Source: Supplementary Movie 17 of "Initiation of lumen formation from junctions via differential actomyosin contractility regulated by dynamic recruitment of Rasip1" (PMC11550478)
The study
The authors image endothelial cells in living, anaesthetised zebrafish embryos while the dorsal longitudinal anastomotic vessel (DLAV) forms. They ask how cell-cell junctions are kept separate from the apical membrane (the surface that will face the lumen), and what the protein Rasip1 does in this.

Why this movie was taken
It is part of the description of where Rasip1 is found in vessel cells over time. The embryo, apparently wild type (not stated in the caption), expresses GFP-Rasip1 (magenta) and the F-actin marker mRuby2-UCHD (green) in the vasculature. Filming started at 32 hours post-fertilisation on a confocal microscope with a 40x water objective. Layout: top left, merge; top right, GFP-Rasip1 alone; bottom left, UCHD alone; bottom right, empty. The printed clock runs from 00:00 to 52:00, most likely minutes:seconds, with about one frame per minute. No scale bar is visible.

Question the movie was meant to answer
Where is the Rasip1 signal within the vessel cells, and does its position or pattern change over time relative to the F-actin outline?

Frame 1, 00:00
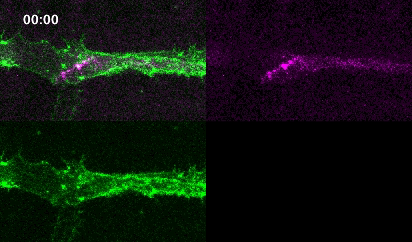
Endothelial cells are building the DLAV, the vessel running along the dorsal side of the embryo. In zebrafish, sprouts climb between the somites, and their tip cells reach toward neighbours and make contact. Junctions form at these contacts and typically spread into rings around new apical membrane, which can open into a lumen. Junction proteins must therefore be cleared from the apical patch while being kept at its rim. Rasip1 is an effector of the small GTPase Rap1, known from other work to restrain RhoA-driven contractility and to be needed for lumen formation. UCHD binds F-actin, so it shows cell cortex, protrusions and actin-rich contacts.

Here the cells already form a continuous cord, joined from below by a faintly outlined stalk, probably an intersegmental vessel. Short filopodia, mostly on the dorsal side, suggest the cells are still exploring. GFP-Rasip1 is unevenly distributed: it concentrates in a short, oblique row of clusters near the branch point, and a weaker, grainy band continues along one arm, between the actin-rich edges rather than on them. The row may mark a cell contact or a young apical patch; without a junction marker, the frame cannot distinguish these. No open lumen is evident. What follows will show whether the clusters persist, spread or resolve into a border.

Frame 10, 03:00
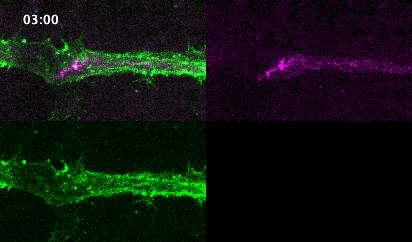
The endothelial cells hold Rasip1 at one internal site while the actin at their outer edges keeps remodelling. The oblique GFP-Rasip1 row near the branch point persists in the same place and at the same angle, which argues against freely moving vesicles and suggests a protein anchored at a membrane domain. Within the row, the separate spots near its middle and upper part give way to one dominant cluster by 01:00, which then stays, with a shorter tail of spots below it. Clusters may be merging, or Rasip1 may be redistributing along a contact; a slight tilt through the focal plane could also contribute. The weaker band along the arm remains between the actin-rich edges.

The arm also extends a small branched tuft of filopodia from its ventral side by 02:00, so exploration is not only dorsal. This protrusive actin carries no detectable Rasip1 enrichment, and still no lumen is evident.

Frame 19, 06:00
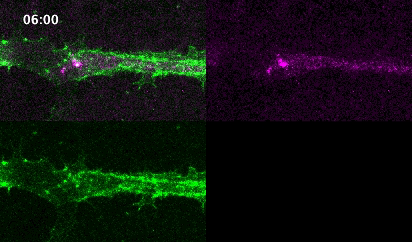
The endothelial cells keep Rasip1 concentrated in one cluster while the rest of the oblique row changes shape. The dominant GFP-Rasip1 cluster stays near the branch point. Its link to the ventral patch, nearly continuous at 03:00, thins to the level of the surrounding haze by 06:00, although the patch itself stays almost as bright. At the other end, the limb that pointed into the arm gives way from 04:00 to a short spur leaning dorsally, away from the arm. The site is therefore stable but its internal pattern is not, as expected if Rasip1 is exchanging or coalescing along a contact or young apical patch. The outline at the stalk also dims, so a focal shift could account for some of the broken link. The cluster's core overlaps a bright F-actin spot, possibly local contact actin, though the two could lie at different depths.

Beside the cluster, grainy Rasip1 fills a wedge between diverging actin-rich edges. This could be cytoplasmic protein or an internal membrane; it is not evidence of an open lumen.

The ventral filopodial tuft persists and fans out into more branches, still without detectable Rasip1, while the dorsal actin tuft near the branch point shrinks. Protrusion is thus remodelling independently of the Rasip1 site.

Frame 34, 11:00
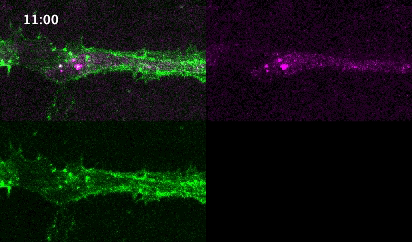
The endothelial cells keep their Rasip1 site near the branch point, but the protein within it remains unsettled. Until 10:00 the dominant GFP-Rasip1 cluster carries its short dorsal spur, which overlaps a streak of F-actin. By 11:00 the cluster has shifted slightly ventrally and the spur has become a separate dorsal spot. The ventral patch varies in brightness from minute to minute and splits into smaller spots, so the row is now a main cluster with separate spots on either side, within faint grainy signal. Rasip1 is probably redistributing along a contact or a patchy young apical membrane; it has not formed a ring or continuous border.

Discrete F-actin spots also populate this region. One lies under the main Rasip1 cluster and the small ventral Rasip1 spot overlaps another at 11:00, yet many others lack Rasip1. Rasip1 therefore does not simply follow actin.

Along the arm, the ventral filopodial tuft retracts into short stubs while new dorsal protrusions appear elsewhere. The stalk's paired edges become clearer, perhaps through focus; they do not establish an open lumen.

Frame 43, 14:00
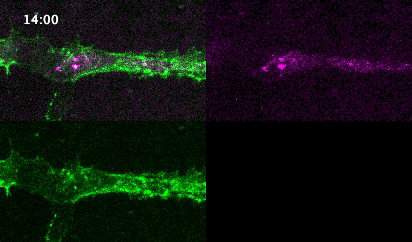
The endothelial cells are rearranging Rasip1 within its established site near the branch point. The main GFP-Rasip1 cluster stays put, but by 13:00 a thin oblique strand links the ventral spot to the one dorsal of the cluster, leaving a dim gap beside it. By 14:00 the strand is patchy again and the dorsal spot has strengthened, so two clusters lie one above the other. Rasip1 may be tracing part of a contact edge around a small membrane patch. That would fit an early ring, but the arc is incomplete and uneven, and neighbouring clusters could produce the same shape.

F-actin does not draw a matching arc. Most of its bright spots here become less prominent, but the one under the main Rasip1 cluster remains distinct. Along the arm, the cells lose most of the remaining ventral stubs and show a smoother, stronger actin edge near the stalk, suggesting cortical consolidation, though focus may contribute. Farther along the arm, a Rasip1 patch becomes more distinct within the central band, between patchy actin-rich regions. It could be a second contact or apical site, but no open lumen is evident.

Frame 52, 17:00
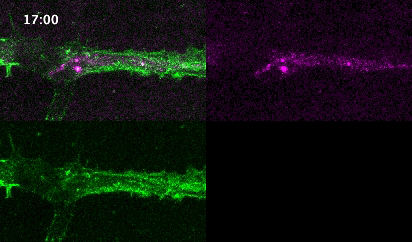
The endothelial cells appear to hold Rasip1 along a lasting oblique edge near the branch point, with the main cluster beside it rather than within it. The GFP-Rasip1 beads of this edge stay bright through 15:00 and 16:00 while the links between them are weak, and by 17:00 they again align as a thin, beaded strand from the dorsal spot to a ventral tail. Grainy Rasip1 fills the arm's side of the site and nearly vanishes beyond the strand, so the strand probably lies where the arm's cell ends against a neighbour with less reporter. Rasip1 would then decorate that contact unevenly, though drift through focus could also thin it. The main cluster shifts slightly ventrally and separates more clearly from the dorsal spot. This still does not form a closed ring.

Along the arm, Rasip1 forms a more continuous, grainy central band, and the second patch persists as a compact spot overlapping F-actin signal. Meanwhile, the arm's patchy actin gives way to longer, lengthwise strands, probably cortical bundles or cell borders coming into focus. The Rasip1 band could mark an elongating contact or apical surface, but no open lumen is evident.

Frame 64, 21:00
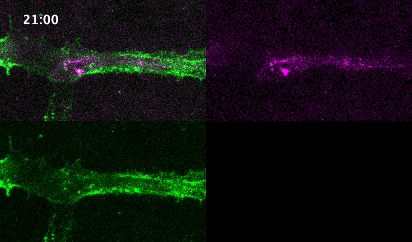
The endothelial cells now hold Rasip1 around a small area near the branch point that is itself losing it. The main GFP-Rasip1 cluster moves ventrally to where the ventral actin edge begins and becomes broader and more angular, while the dorsal spot stays in place. The cell outline hardly moves, so the cluster is travelling within the cord. By 21:00 the two lie about 40% of the cord's thickness apart, and Rasip1 between them has fallen below the level of the arm's haze. The dorsal spot joins the nearest oblique beads as a bent strand and also draws out briefly along the vessel axis into the arm. Strand and cluster therefore partly enclose the depleted area. This fits Rasip1 at the rim of a small apical patch, but an organelle excluding the protein could look similar, and the outline is open toward the arm.

The ventral end of the oblique tail stays bright to 20:00 and drops to haze by 21:00. The stalk's actin outline breaks up at the same time, so some focal change is likely. The F-actin spot under the main cluster moves with it.

Along the arm, the compact Rasip1 spot spreads into a grainy patch. F-actin now concentrates more in two lengthwise edges near the branch point, with grainy Rasip1 between them; this does not establish an open lumen.

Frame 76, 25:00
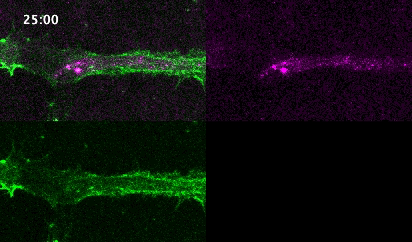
The endothelial cells begin to close the Rasip1-poor area near the branch point. The main GFP-Rasip1 cluster reaches its most ventral position at 23:00, about a third of the cord's thickness from where it lay at 10:00, and the gap above it is darkest at 22:00–23:00. From 24:00 the cluster moves back dorsally, and by 25:00 the gap has narrowed and its Rasip1 has risen above the arm's haze. Rasip1 may be moving from a rim onto a small apical patch, or the patch may be shrinking so that its rim collapses together; nothing here separates these. The area did not expand into a visible lumen.

The strand's extension along the vessel axis fades, while the ventral tail returns as a thin line by 23:00 and breaks into beads by 25:00. Its return at a similar angle supports a lasting contact that Rasip1 decorates unevenly. Drift through focus remains possible, since the stalk's actin outline also thins.

Along the arm, grainy Rasip1 stays between actin-rich edges, and its compact patch becomes more diffuse. Far from the branch point, the cells extend slender ventral filopodia without detectable Rasip1, again separating protrusive actin from the internal Rasip1 domain.

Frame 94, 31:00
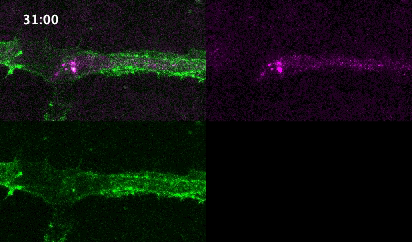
The endothelial cells draw Rasip1 together near the branch point, filling the area that had been depleted. By 26:00 the space between the main GFP-Rasip1 cluster and the dorsal spot holds far more Rasip1 than the arm's haze. The two closely stacked spots seen from about 28:00 are these same two clusters brought together, with smaller beads close beside them on the tail side by 31:00. The change fits Rasip1 passing from the edge of a small apical patch onto it, or that patch collapsing; the spots form no closed ring. The tail stays visible throughout, as a thin line or beads at a similar angle, which strengthens the case for a lasting contact.

The F-actin spot remains under the ventral, main cluster and stands out more as the actin around it dims. The dorsal Rasip1 spot is nearly as bright but has little F-actin, so signal leaking between channels is unlikely to explain the overlap.

Along the arm, grainy Rasip1 stays a central band about half as wide as the actin outline. The distant ventral filopodia shorten from 29:00 and are gone by 31:00, while fine dorsal ones extend near the branch point, so protrusion remains transient and without detectable Rasip1.

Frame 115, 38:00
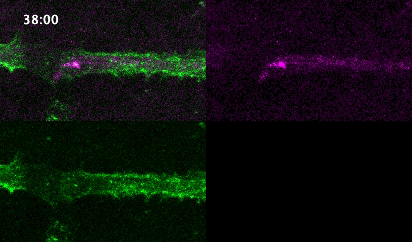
The endothelial cells finish joining the Rasip1 clusters and bring them back to the middle of the cord. The two stacked GFP-Rasip1 spots fuse into one by 33:00, and the cluster then moves dorsally until it lies midway between the actin edges by 38:00, undoing its earlier ventral excursion. From 34:00 the oblique tail runs almost without a break into the cluster. By 38:00 the upper part lies along the vessel axis, ending in the bright cluster, while the tail still points toward the stalk. This shape probably follows a contact that turns from the stalk into the arm, or a narrow, unopened apical surface; a closed ring is absent.

The F-actin spot travels with the cluster throughout. It dims somewhat by 38:00 but still stands out clearly from its surroundings, so the two are moving as one structure or are held at the same site.

Along the arm, grainy Rasip1 stays internal while the dorsal actin edge sharpens into a line. Short ventral filopodia return, again without detectable Rasip1. No open lumen is evident.

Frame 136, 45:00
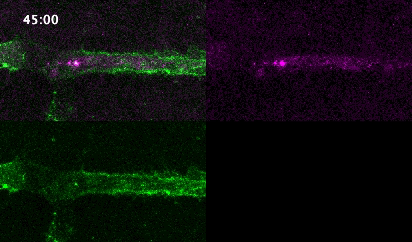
The endothelial cells hold Rasip1 in the main cluster while the bent strand behind it breaks up. GFP-Rasip1 is still nearly continuous at 39:00, but beads separate from 40:00, and by 45:00 the oblique tail is a hazy patch. The main cluster keeps to the middle of the cord with smaller spots in line along the vessel axis. From 42:00 one small spot on the far side of the branch point lies farther from the cluster each minute, reaching toward the neighbouring cell. Rasip1 is probably redistributing along a contact, or the contact itself is shifting away from the cluster, though the stalk's narrowing actin outline means focus may contribute. No ring has formed.

The F-actin spot under the main cluster stays in place through 45:00, without a matching one under most of the beads. This lasting overlap favours contact-associated actin or another compact structure holding both proteins.

Along the arm, a ventral filopodium extends at 39:00–40:00 and then retracts, and the ventral edge becomes smoother and more continuous by 45:00. Grainy Rasip1 fills the band between the actin edges, consistent with an internal membrane domain or cytoplasm; no open lumen is evident.

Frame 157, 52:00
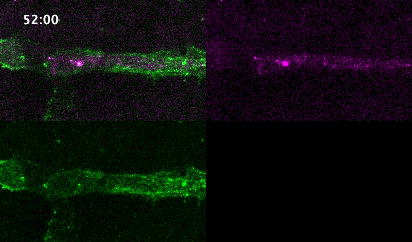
The endothelial cells end the sequence with Rasip1 still concentrated in the main cluster, now well separated from the protein on the far side of the branch point. There GFP-Rasip1 forms a short, faint beaded line, seen at 48:00 and again by 52:00, with a small bright spot beyond its dorsal end. The area between line and cluster holds only slightly less grainy Rasip1 than the arm, and the signal falls to near background past the line. The line therefore probably lies at the end of the arm's cell, and the area is more likely cytoplasm than a cleared patch. No ring or lumen is evident. The F-actin spot under the cluster persists, and another appears close to the far Rasip1 spots.

F-actin becomes sparser in the arm near the branch point and its dorsal edge breaks up there, perhaps through cortical remodelling or focus. Short ventral filopodia return without detectable Rasip1.

Over 52 minutes, Rasip1 stays mostly internal to the actin-rich outer cortex, with one lasting cluster and a changeable strand. The clearest rearrangement is the Rasip1-poor gap that opened up to 23:00 and then filled. This fits a contact beside a young apical domain, but without junction or apical markers the two cannot be separated.

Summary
Endothelial cells of the DLAV join at contacts. In other work, these contacts reshape into junctional rings around apical membrane that can open into a lumen, and Rasip1, a Rap1 effector, supports this partly by restraining RhoA-driven contractility (PMC8380458). Here the cells already form a cord at 00:00, with an F-actin-rich outer cortex and GFP-Rasip1 in an oblique row near the branch with the probable intersegmental vessel. By 11:00 the row has become a dominant cluster with separate spots. The main cluster then moves ventrally by about a third of the cord's thickness, while a dorsal spot and an oblique strand stay behind, so that by 21:00–23:00 Rasip1 partly encloses an area with less Rasip1 than its surroundings. This gap fills by 26:00, the two clusters fuse by 33:00, and the cluster returns to mid-cord as part of a bent strand by 38:00. The strand then breaks up, leaving the cluster and a faint line beyond the branch point at 52:00. Along the arm, weaker, grainy Rasip1 stays mostly between the actin edges. Filopodia extend and retract throughout without detectable Rasip1. No closed Rasip1 ring or open lumen is evident.

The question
The movie answers this partly. Rasip1 lies mostly inside the F-actin outline, as bright clusters near the branch point and a central band along the arm about half as wide as the outline. The general location persists, but the local pattern changes. The clearest change is from clusters and a strand around a depleted gap (21:00–23:00) to Rasip1 filling that gap (26:00) and a single central cluster (33:00). The authors' caption describes relocation of Rasip1 from boundary to apical domain, and this step fits that direction, though a small patch whose rim collapses would look the same. Neither domain is labelled here. In fixed embryos, Rasip1 was found in junctional patches, then only within the apical compartment at 32 hpf, and at junctions by 36 hpf (PMC8380458), so both sites are plausible. One F-actin spot accompanies the main cluster throughout, while many actin spots, the filopodia and most of the outer cortex lack enrichment.

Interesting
1. The Rasip1-poor gap opens from about 13:00, is darkest at 22:00–23:00 and fills by 26:00. It could be a small apical patch that Rasip1 first borders and then enters, or one that collapses. I am confident of the opening and filling, and unsure of the cause. GFP-Rasip1 imaged with VE-cadherin or ZO-1 and podocalyxin would show whether the rim is junctional and the gap apical.

2. The oblique strand thins and returns at a similar angle (17:00, 23:00–26:00, 31:00–39:00), and grainy Rasip1 nearly vanishes beyond it. It probably follows the end of one cell against a neighbour with less reporter; moderate confidence, because drift through focus could mimic the thinning. Fast volumetric imaging with a junction marker, with and without Rap1 inhibition, would test whether Rasip1 loads in pulses.

3. One F-actin spot coincides with the main cluster in nearly every frame and follows it ventrally and back. Contact actin might hold Rasip1 there, Rasip1 might organise the actin, or both might sit on one compact structure such as a vesicle. Channel leakage is unlikely, since a Rasip1 spot nearly as bright at 29:00 has little F-actin. I have high confidence in the overlap and low confidence in any causal link. Three-dimensional colocalisation, brief actin disruption and UCHD imaging in *rasip1* mutants would test it.

